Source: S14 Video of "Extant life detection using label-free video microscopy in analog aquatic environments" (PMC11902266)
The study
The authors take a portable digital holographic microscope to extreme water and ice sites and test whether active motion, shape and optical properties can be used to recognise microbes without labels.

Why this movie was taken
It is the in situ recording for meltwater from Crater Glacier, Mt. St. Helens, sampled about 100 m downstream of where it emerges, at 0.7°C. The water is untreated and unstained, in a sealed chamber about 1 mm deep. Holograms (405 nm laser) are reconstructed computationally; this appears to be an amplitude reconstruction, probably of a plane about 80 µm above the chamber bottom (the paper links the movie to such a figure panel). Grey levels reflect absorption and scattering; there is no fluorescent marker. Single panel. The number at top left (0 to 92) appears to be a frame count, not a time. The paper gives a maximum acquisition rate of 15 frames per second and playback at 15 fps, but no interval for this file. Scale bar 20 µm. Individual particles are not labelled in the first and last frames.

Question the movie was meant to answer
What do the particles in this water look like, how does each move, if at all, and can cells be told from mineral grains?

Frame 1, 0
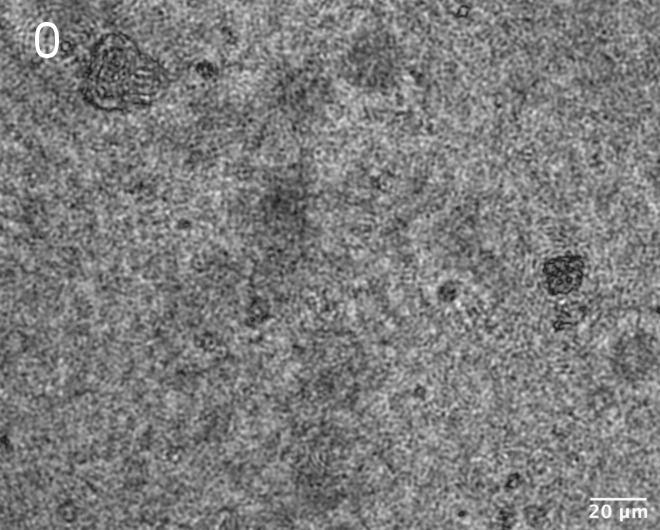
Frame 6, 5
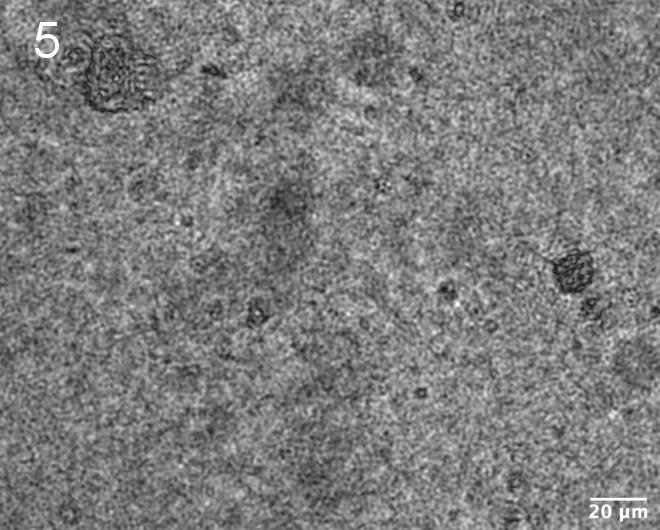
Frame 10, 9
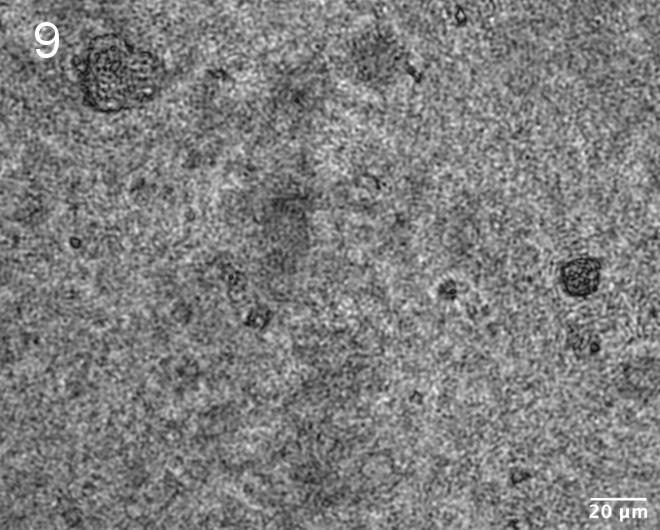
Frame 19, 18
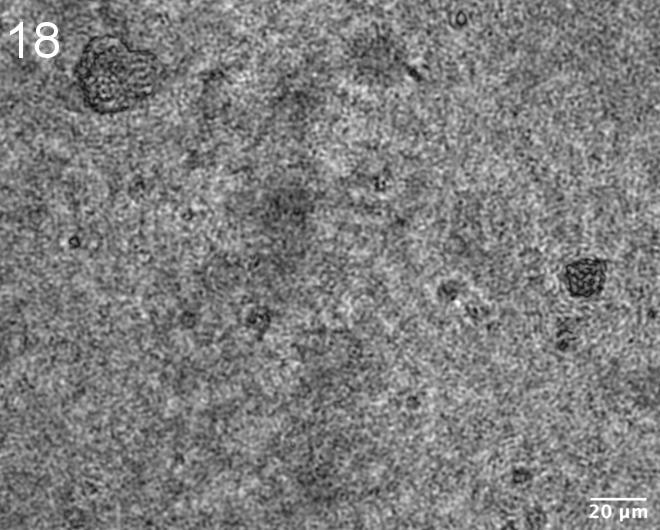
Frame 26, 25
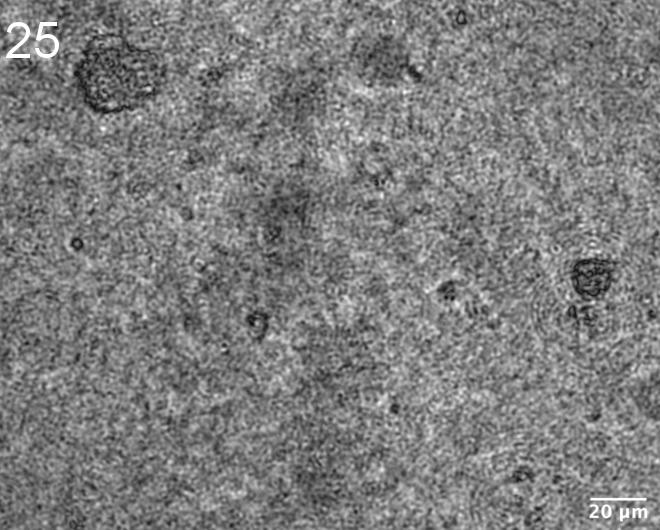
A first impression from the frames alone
The circling companion behaves as a two-part rotor: spot on an outer circle, smudge on a smaller, leading inner circle. Seen: the compact spot runs round a circle of about 8 µm radius for nearly two laps. By eye, the smudge follows a smaller path round about the same centre, roughly 4–5 µm out and slightly ahead, at every part of the lap (for example frames 10, 14, 19, 29, 33, 37, 39). The spot sometimes looks like a short bar (frames 32–33). Inference: a simple swimmer with a trailing flagellum should not have a consistently leading inner partner. Options are one curved or helical cell turning about an axis along the line of view, a cell with an attached appendage or second cell, two cells at different depths, or a diffraction trace. A fixed twin image should not turn with the orbit, so the rotation favours a real oriented object.

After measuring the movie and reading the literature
A lopsided speck turns in glacier water
In one movie of meltwater from a Mt. St. Helens glacier, one small dark spot and a fainter patch just inside and ahead of it turn together for nearly two full circles, as one lopsided object would, but the movie cannot say whether it is one curved cell, a cell with its flagellum in front, a cell carrying a particle or a passively spun grain.

One object in one movie is described here. The tests that would settle its nature, refocusing in depth and phase in every frame, need raw holograms and could not be run.

A small dark spot beside a larger grain circles in untreated glacier meltwater. The first reader thought a faint patch inside the circle goes round with it, slightly ahead. It does. The spot follows a circle of 8.3 µm radius for 1.8 laps in frames 2-39. I turned every frame so that the spot lay in the same direction, without using the patch. The patch then sharpened into a blob 5.4 µm from the spot, inward and about 40° ahead. It fades if frames are only shifted, and 0 of 300 angle shuffles matched it. In 34 of 38 frames the patch lies within 30° of its mean direction relative to the rotor (R = 0.91; lab frame 0.25), in slow and fast steps alike. Six control sites gave 0.34 or less.

What is seen is a locked direction. The distance varies from frame to frame (4.0-8.5 µm), perhaps because a fainter arm continues the patch, so stiffness is inferred. A ghost fixed in the optics and a smear from motion are excluded. The out-of-focus image of a tilted or curved body is not, and a stationary particle nearby also has a striped patch.

The jerky turning is misleading. Large angular steps occur where the background changes most (rho = -0.82), as if frames were left out. On the inferred clock turning is more even, 7-10° per native frame, but not constant. No speed in seconds is given.

Life is inferred. All five other particles tracked stayed put, and the large body did not visibly turn. But that body drifts mostly in the same fast steps, so flow is not fully excluded. A pulling flagellum in front is possible, though it should be too thin to show. A curved or burdened cell fits best.

The paper does not describe a rotor in the passages read. Fig 8C appears to show this grain, patch and spot in phase, among high-contrast microminerals; the match is by eye and its scale bar disagrees. Strong phase argues against a bare 1 µm bacterium. Fig 9C plots one tight multi-lap circle from glacier discharge, smaller by its scale bar. No rotor was seen in 0 of 3 other movies, a weak search.

Circling swimmers are ordinary. What remains is a measured, leading inner patch on one object.

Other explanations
(1) Circling flagellate with a leading, pulling flagellum, about 15%. For: the patch leads; hairy flagella pull the cell in Stramenopila (PMC12423646) and a motile snow chrysophyte is known (PMC12077220). Against: a thin flagellum should be almost invisible at NA 0.3 (inference), and the patch has strong phase if Fig 8C is this object. (2) Real spot on an oriented body whose patch is only its diffraction figure, about 18%. For: striped texture; varying patch distance; the stationary particle at (448,290) also has a striped patch beside it. Against a lab-fixed optical ghost: lab R = 0.25 only, so an oriented turning body is still needed. Refocus would decide; not possible here. (3) Passive clump or mineral spun by local flow or by the dark body, about 10%. For: probable strong phase; body steps fall in the same frames (1.7 vs 0.34 px). Against: much of that synchrony fits uneven frame spacing, and from frame 10 to 24 the body moves about 2 px while the rotor turns 127°. (4) Two independent swimmers, motion lag or processing trail, about 2%. Against: locked direction; the patch leads, lies inside the path and does not change with step size.

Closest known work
Nearest opened: PMC12423646 (passages): hairy flagella pull Stramenopila cells. Same: a leading appendage. Differs: no rotor measured, not glacier water. PMC12077220 (opened, a check, passages): swimming snow algae including a Hydrurus-like chrysophyte. Same: cold habitat. Differs: no locked two-part rotor in the passages read. PMC3909247 (opened, a check, passages): loops and helices of Pseudomonas by holography. Same: looping tracks. Differs: no co-rotating partner in the passages read. Abstracts only: PMC5680276 (sperm rotating about a tether because of an asymmetric beat) and PMC5308837 (chiral cell shape). Left as new: only the measured locked, leading inner patch on one circling object in this sample.

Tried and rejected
Fixed lab-frame ghost: rejected, patch direction follows the orbit. Motion lag or trail: rejected, same geometry in slow and fast steps, and it leads. Chance speckle: rejected by 0 of 300 shuffles and six control sites. Stop-and-go turning as behaviour: not supported, largely uneven frame spacing, though that spacing is itself inferred from background change. Gear-like coupling to the dark body: no body turning found, by a method not tested on a known turning object. Not run: numerical refocus, since the movie gives amplitude only. The first script failed on an import.

